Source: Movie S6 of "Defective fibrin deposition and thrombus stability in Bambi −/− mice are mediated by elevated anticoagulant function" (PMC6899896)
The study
The authors injure the wall of cremaster muscle arterioles with a pulsed laser in living, anaesthetised mice, film thrombus formation, and test what the transmembrane protein BAMBI and two endothelial anticoagulant proteins, thrombomodulin (TM) and tissue factor pathway inhibitor (TFPI), do in it.

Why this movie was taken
It shows the wild-type (Bambi+/+) mice of the antibody-blocking experiment. Four panels, each a representative injury: control goat IgG (top left), anti-TM (top right), anti-TFPI (bottom left), both antibodies (bottom right). Brightfield (grey) is combined with fluorescence: green, platelets (DyLight 488 antibody to platelet GPIb); red, fibrin(ogen) (injected Alexa 647-fibrinogen); yellow, both in the same region. Labels and antibodies were injected before injury. Each panel has its own clock (hh:mm:ss.ms), running from 0 to about 3 min 22 s. Scale bars 10 µm.

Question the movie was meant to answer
In wild-type mice, does blocking TM, TFPI or both change platelet accumulation, fibrin(ogen) accumulation or shedding of pieces from the thrombus after laser injury, and if so how?

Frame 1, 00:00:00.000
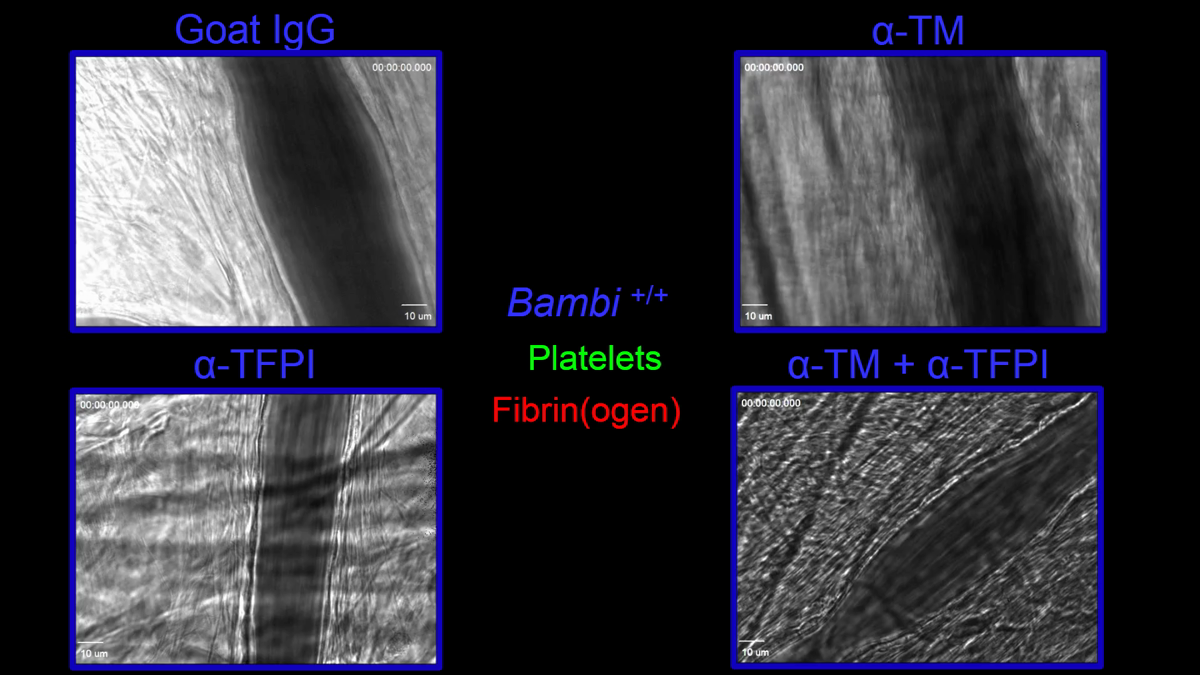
These are arterioles in the cremaster muscle, each a tube of endothelium wrapped in smooth muscle and carrying fast blood. Intact endothelium keeps this blood fluid. TFPI restrains the start of coagulation by inhibiting factor Xa and the tissue factor–factor VIIa complex. Thrombomodulin captures thrombin, diverting it from platelets and fibrinogen toward activating protein C, which shuts down factors Va and VIIIa. In this model, laser injury is known to trigger local thrombin generation; thrombin activates platelets and converts fibrinogen to fibrin. Blocking either brake, or both, tests how far each limits thrombus growth and stability, and whether their effects add up.

At clock zero, all four vessels are in a resting, non-thrombotic state. Red cells fill the lumens, their haemoglobin darkening them, and faint lengthwise streaks fit flowing blood. The walls look continuous, and neither GPIb-labelled platelets nor fibrin(ogen) has collected on them. Labelled platelets and fibrinogen are already circulating, but are probably too fast or diffuse to register here. The antibodies are also present, so blocking TM, TFPI or both has not by itself produced a visible clot in these segments. The arterioles differ in calibre, so local shear may differ too, which matters when comparing single injuries.

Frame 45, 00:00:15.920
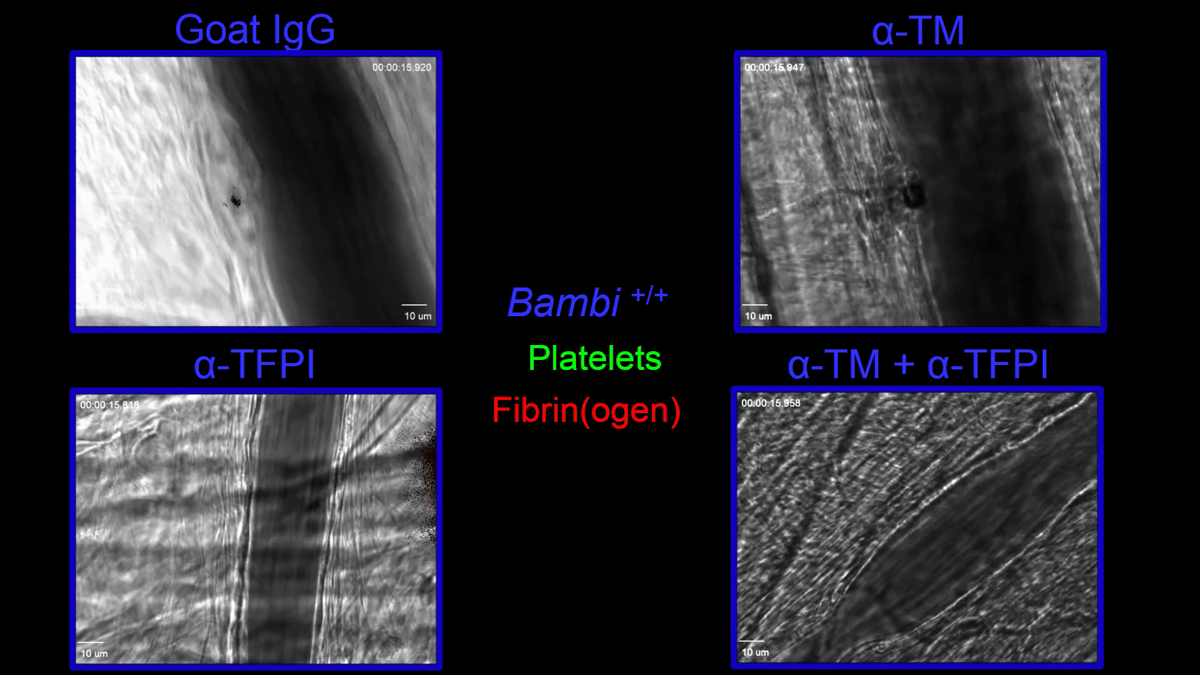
The laser has now damaged the arteriole wall in the control IgG and anti-TM mice. Both vessels stay intact past 14 s, then show a small dark lesion at the wall by about 16 s. In the control, the wall beside the lesion also bulges into the blood column, probably through local swelling or displacement of endothelium and smooth muscle, though tissue movement and a focus shift may contribute. The round dark body in the anti-TM wall is probably heat-damaged tissue or a small gas bubble. The control's finely speckled spot may be the very first adhering platelets, because the overlay draws weak fluorescence as near-black.

Neither lesion yet carries clear GPIb-labelled platelets or fibrin(ogen), so the wall has been injured before any definite thrombus. In other laser-injury work, activated endothelium and exposed tissue factor start thrombin generation within seconds, which is probably beginning here.

The anti-TFPI and double-antibody vessels show no lesion or clot. Equal clock readings may therefore not mean equal times after injury, and growth should be compared from each vessel's own lesion.

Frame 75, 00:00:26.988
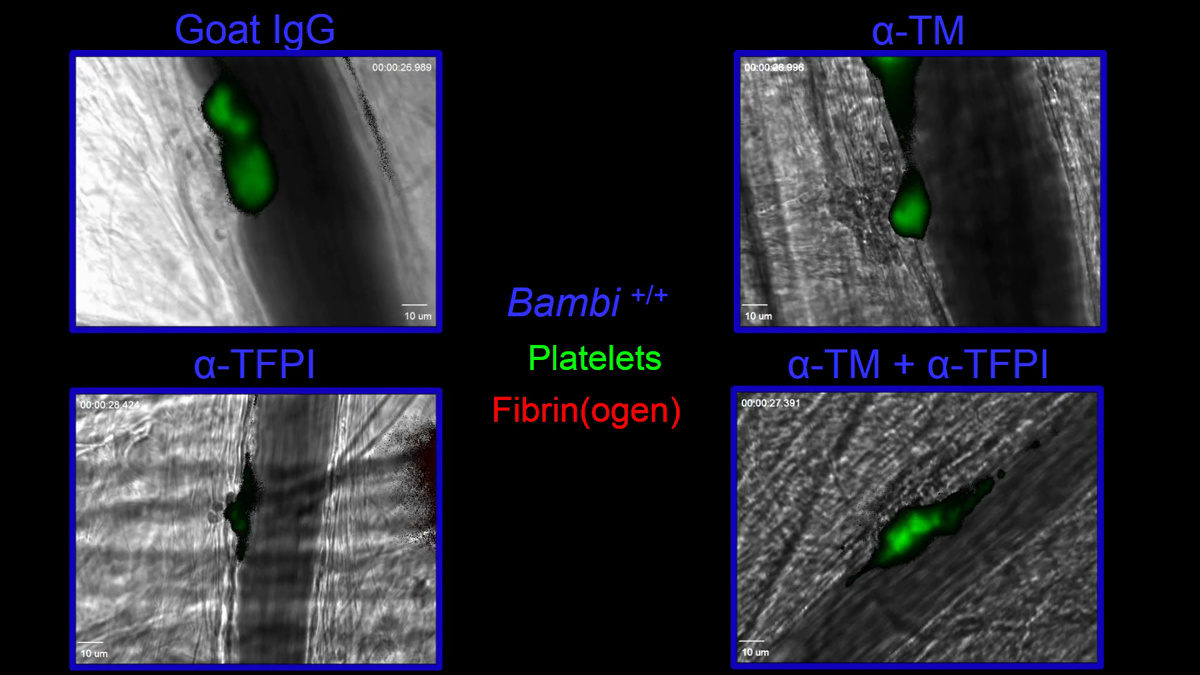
Platelets are now adhering and aggregating at all four injured walls. In the control and anti-TM arterioles, the first small deposits grow within about 10 s into masses protruding into the blood. GPIb–von Willebrand factor tethering probably captures platelets, then thrombin and ADP activate them so they bind one another. The double-antibody vessel is injured by about 18.5 s, when the first platelets are already there, and carries a long aggregate by 27 s. The anti-TFPI lesion appears only at about 26 s, so its thin platelet layer reflects youth, not weaker growth.

Early attachments are unstable, and they are not confined to the lesion. In the control, platelets first build up on the opposite wall, where at about 20 s they form a larger mass than at the lesion; most of it is gone by 24 s, leaving only faint signal. Smaller deposits come and go on the opposite wall of the anti-TM and double-antibody vessels too. Activated platelets or soluble agonists may reach that wall, or the laser may have affected it. The anti-TM mass farther along the injured wall shifts between frames, and small clumps appear and vanish beside the double-antibody thrombus, fitting detachment or transient adhesion.

No lesion shows fibrin(ogen) yet, so visible platelet accumulation comes first, even with both brakes blocked.

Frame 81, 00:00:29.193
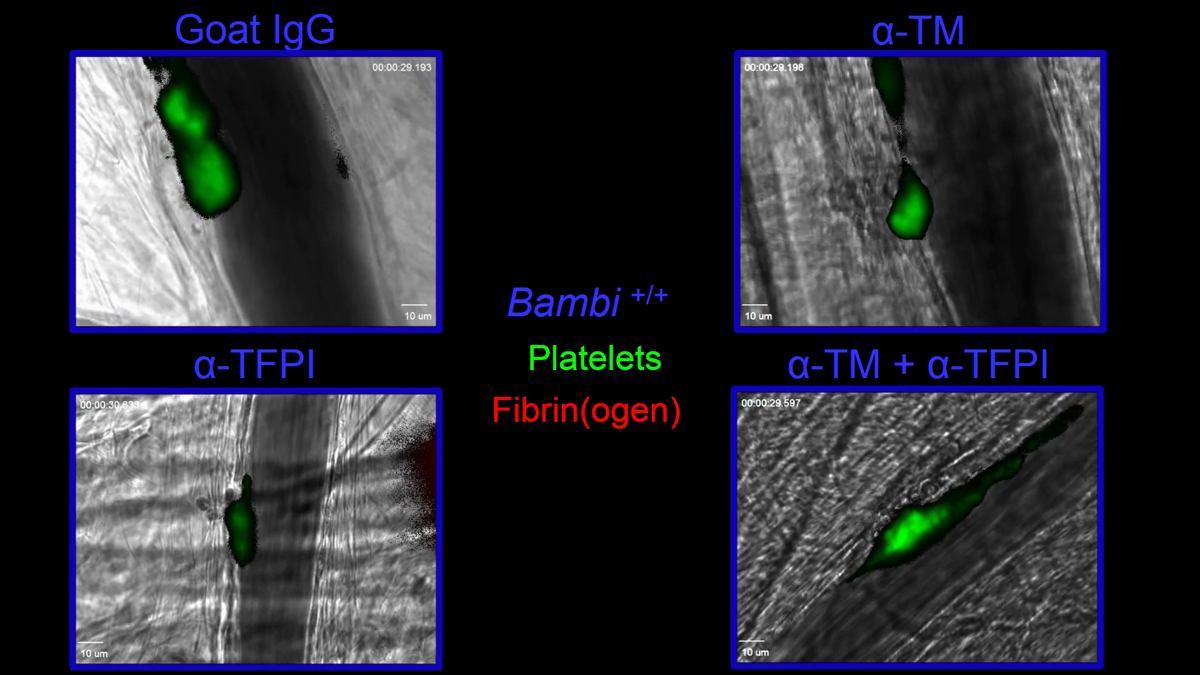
Platelets are now remodelling the young aggregates, adding to stable cores while loosely held material stretches and breaks away. The anti-TFPI injury shows this best: its thin layer briefly draws out into a long strand along the wall, and about 1 s later the strand is gone, leaving a thicker, compact deposit. Shear probably strips weakly bound platelets, though some may have been pulled back into the core. In the anti-TM arteriole, the platelet mass farther along the wall thins and retreats, while the one at the lesion holds and thickens slightly. The double-antibody aggregate keeps its dense core and extends a tail along the wall, probably downstream, where separate clumps had been.

The control thrombus shifts together with its vessel wall, so that displacement is tissue motion, not detachment. It also keeps recruiting platelets, its area growing by about a fifth in 2 s. Fibrin(ogen) is still undetected at every lesion; the faint signal beside the anti-TFPI vessel lies outside the arteriole. Shedding of platelets alone therefore needs no visible fibrin, and does not yet separate the treatments.

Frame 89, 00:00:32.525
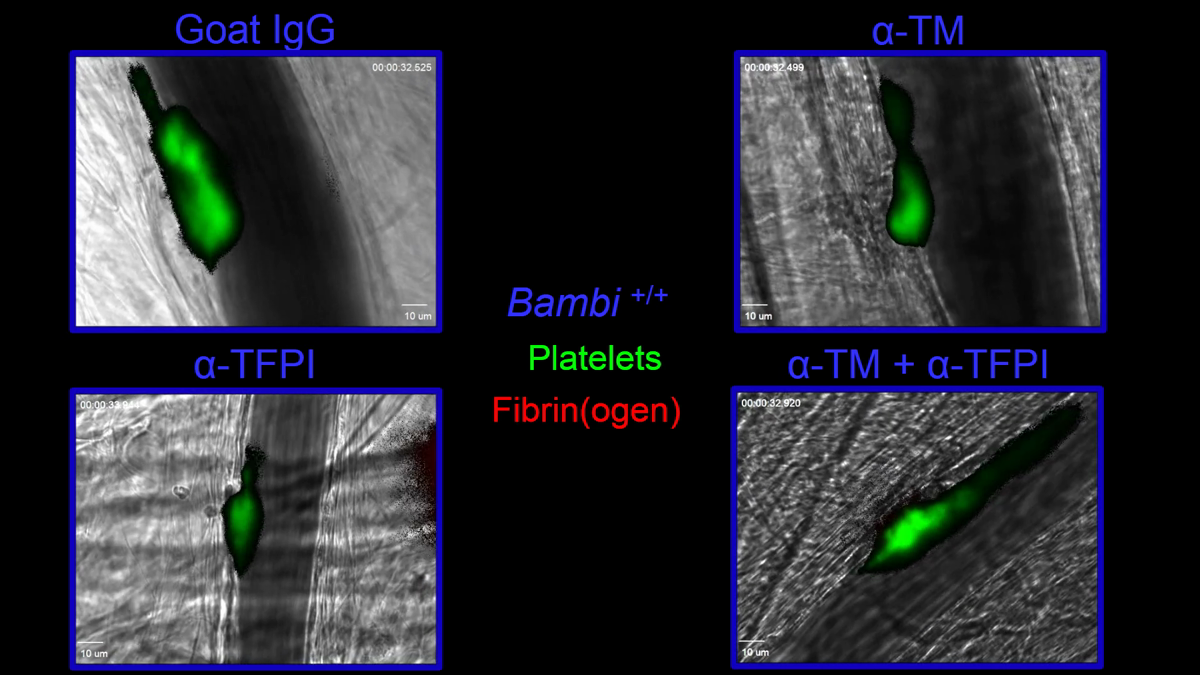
Platelets are consolidating the young aggregates into continuous thrombi, filling gaps faster than shear strips them. In the control, platelets fill the waist between the two bright lobes, making one broader mass. The thrombus also rides with the moving wall, bringing a thin tail into view, so not all of that apparent lengthening is growth. The weak far-wall deposit keeps dispersing.

In the anti-TM arteriole, the outlying mass retreats further while a dim one appears nearer the lesion and joins the core within about 2 s. Newly captured platelets or a displaced clump could explain this. The anti-TFPI core thickens and brightens, and platelets lengthen its short tail. In the double-antibody vessel, the ragged tail becomes a broad, continuous band, although its far end still fluctuates. The dim tails probably hold fewer, more loosely packed platelets than the bright cores.

The double-antibody thrombus also shows the first trace of fibrin(ogen), from about 31 s, only some 12 s after its lesion was first seen. It is very faint and lies over the wall-facing part of the core, so thrombin is probably already acting there while platelets still dominate growth. The other three lesions show none.

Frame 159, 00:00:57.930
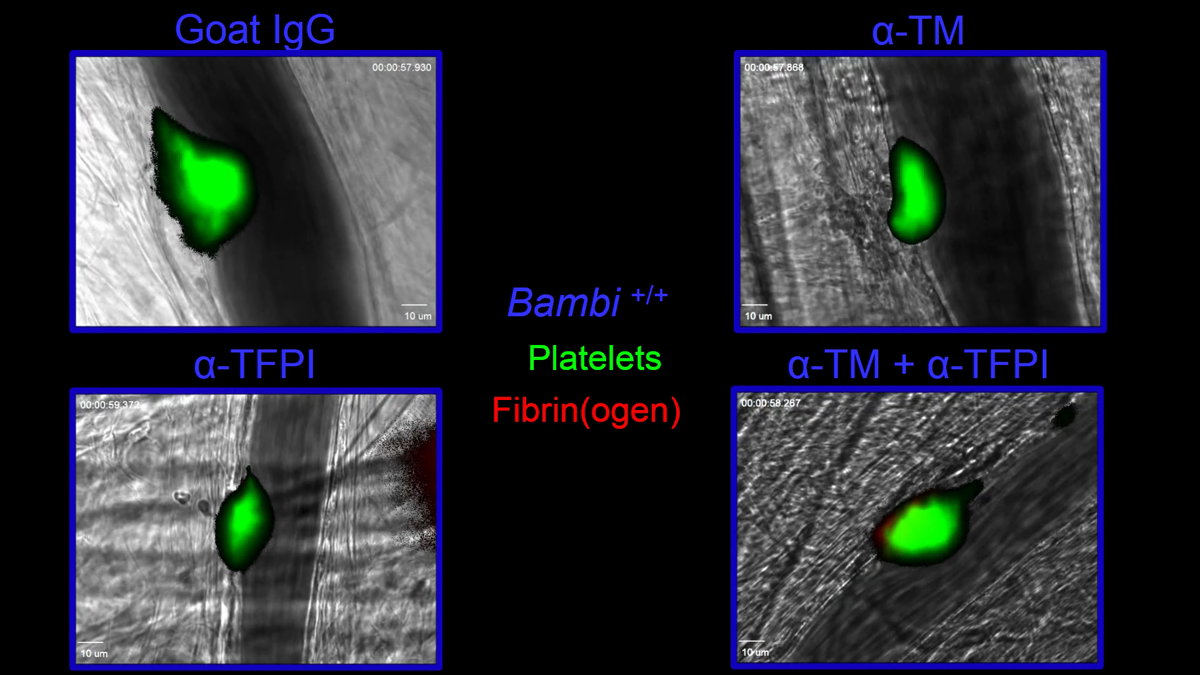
Fibrin(ogen) is now accumulating steadily in the double-antibody thrombus, while the control and anti-TM thrombi remain visibly platelet-only. It is plain by about 41 s along the wall-facing side of the platelet core and stronger by 54 s. Thrombin is probably highest there, near exposed tissue factor and sheltered from flow. Control and anti-TM injuries show none after about 40 s. At the wall-side tip of the anti-TFPI thrombus a barely visible speck emerges at about 57 s, some 31 s after that lesion. This could mean that the two brakes overlap, though it is one injury per treatment.

Platelets are also packing into compact, brighter mounds. The control's two lobes merge into one rounder mass bulging into the lumen, probably through contraction and continued recruitment. The anti-TM outlying mass is lost by 36 s. The double-antibody tail pinches off and moves away along the wall between 41 and 44 s, and a short projection at the opposite end comes and goes around 52 s. Small clumps still come and go along the anti-TFPI and double-antibody walls, so early fibrin(ogen) has not ended shedding.

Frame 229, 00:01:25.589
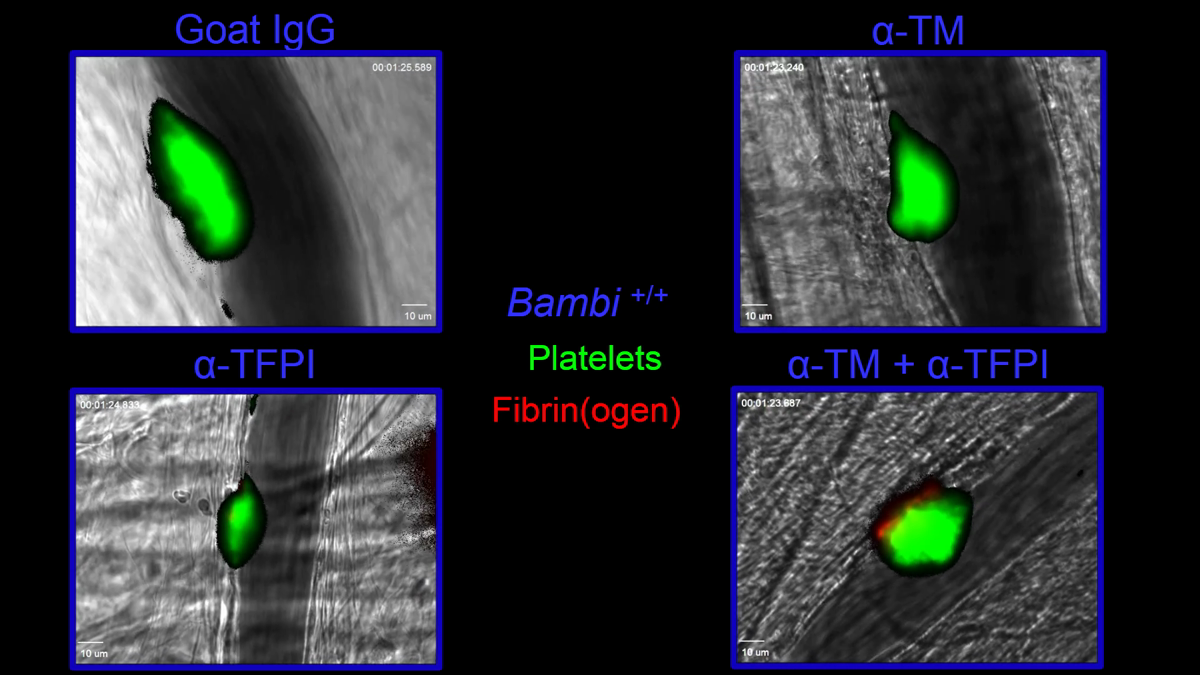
Fibrin(ogen) is building up in the double-antibody thrombus, spreading from one edge into a band along its wall-facing side while the platelet core bulges farther into the lumen. Coagulation therefore probably remains strongest near the injured wall, where flow dilutes thrombin least; it overlaps platelets mainly on the wall-facing side. The tail is lost by about 1 min 20 s, so fibrin(ogen) at the base does not hold these outer platelets.

The anti-TFPI thrombus is now accumulating fibrin(ogen) too. The speck at its wall-side tip brightens to a peak around 1 min 5–10 s, then fades without vanishing, while a second focus against the wall, overlapping the platelets, appears by about 1 min 5 s and grows steadily. Its platelet area meanwhile shrinks by about a fifth, suggesting that compaction or loss outpaces recruitment. The anti-TM base shows only a faint trace around 1 min 13–18 s that then drops out, and the control stays visibly platelet-only. The control's dense core lengthens along the wall, while the anti-TM core thickens into the lumen and extends a tip.

Small clumps come and go along the wall beyond the control and anti-TFPI thrombi, either shed platelets or transient adhesions, so unstable attachment also accompanies intact brakes.

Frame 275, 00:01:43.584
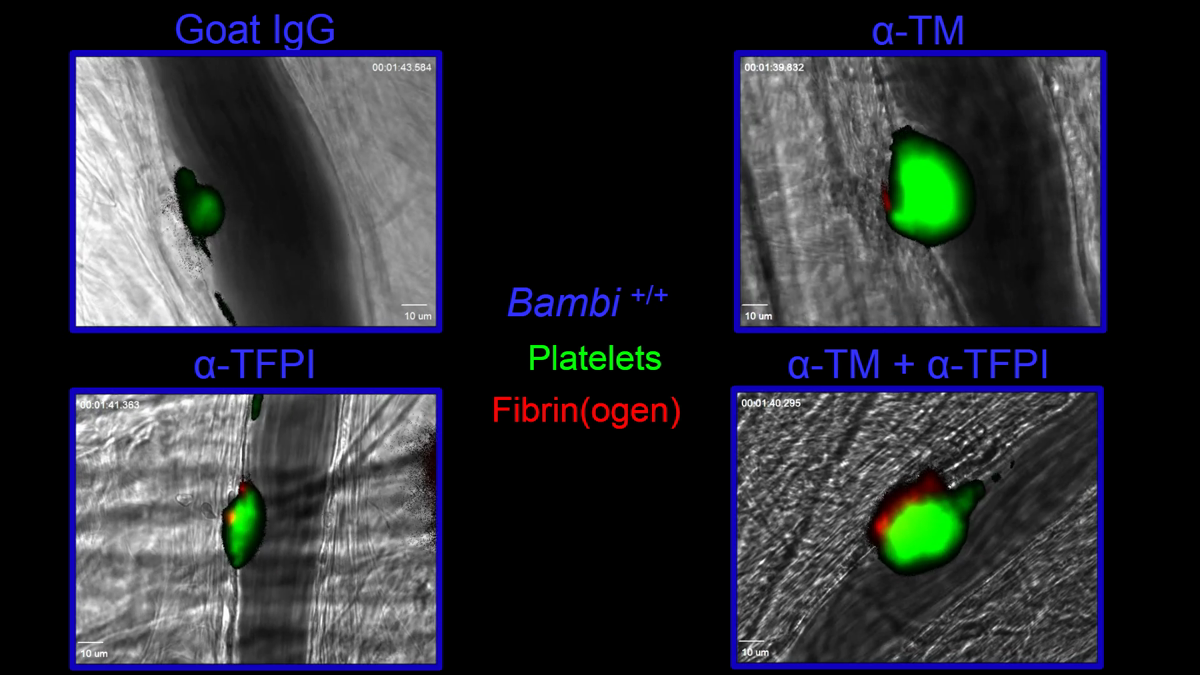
The control thrombus embolises, then the injury site starts rebuilding. Without visible fibrin(ogen), its platelet mass slides along the wall, bunches up and draws out a thin trailing strand by 1 min 32 s. Within about the next second nearly all of it is gone, leaving a tiny remnant while the wall stays in view. Shear drag on the bulging mass probably exceeded its hold on the wall. Over the next 10 s platelets form a small, dim new mound there, so the wall remains thrombogenic.

In the anti-TM thrombus, fibrin(ogen) becomes persistent at the wall-facing base from about 1 min 25 s. Its extended tip is lost by about 1 min 33 s, but the core enlarges. In the anti-TFPI thrombus, where fibrin(ogen) started earlier, both foci brighten, the wall-side one partly overlapping platelets, though platelets barely change. Fibrin(ogen) intensifies in the double-antibody thrombus, where its extent levels off from about 1 min 33 s while platelets regrow a tail with clumps beyond it.

Basal fibrin may anchor cores while outer platelets shed, but one injury per treatment cannot establish this.

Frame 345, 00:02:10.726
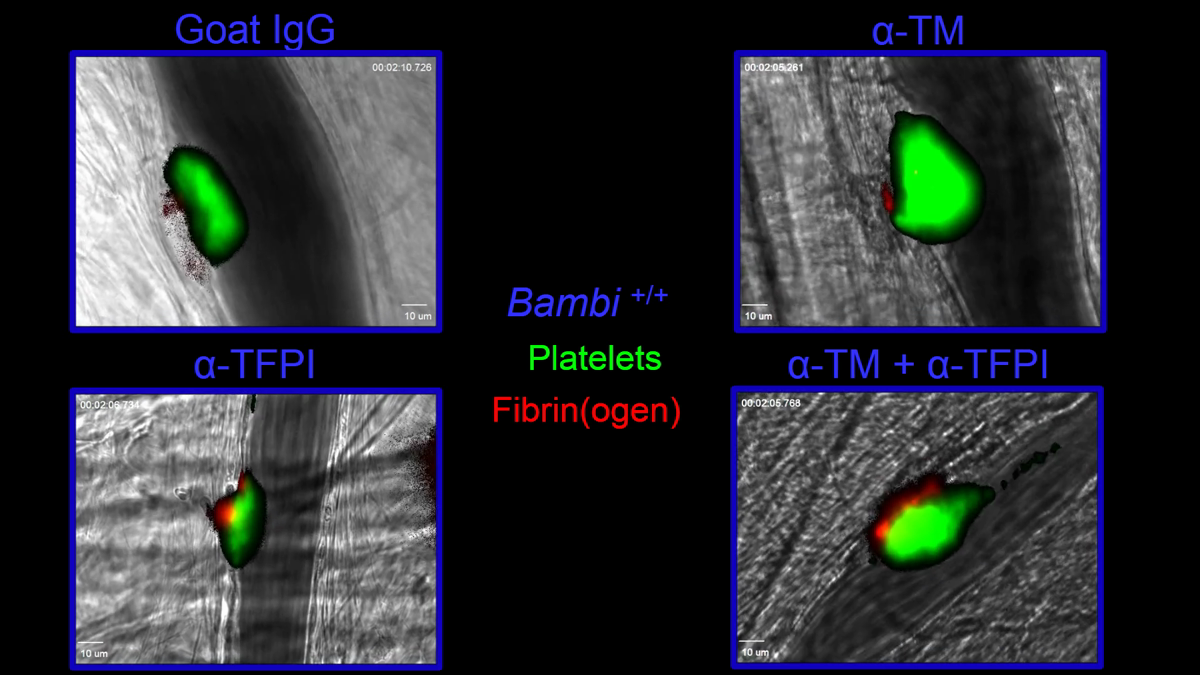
The control injury site rebuilds quickly after embolising, and coagulation now becomes visible there too. Within about 27 s, platelets turn the small, dim mound into a bright mass elongated along the wall, with roughly half the area of the thrombus that was lost. The retained wall and remnant platelets probably still supply thrombin and ADP. Faint fibrin(ogen) emerges on the wall-facing side from about 1 min 52–57 s and persists, roughly 100 s after injury; the speckling beside it is near background and less certain. Intact brakes therefore did not prevent fibrin(ogen) here, although it came later than in the other injuries, and embolisation may have delayed it.

In the anti-TFPI thrombus, fibrin(ogen) nearly triples in area and bulges out on the wall side while platelets barely increase, so the two are not growing in step. The anti-TM core keeps enlarging over a small, slowly growing fibrin(ogen) patch. The double-antibody thrombus keeps its fibrin(ogen) band, but its platelets lose and then regrow a tapering tail, with a chain of clumps beyond it, fitting continued shedding.

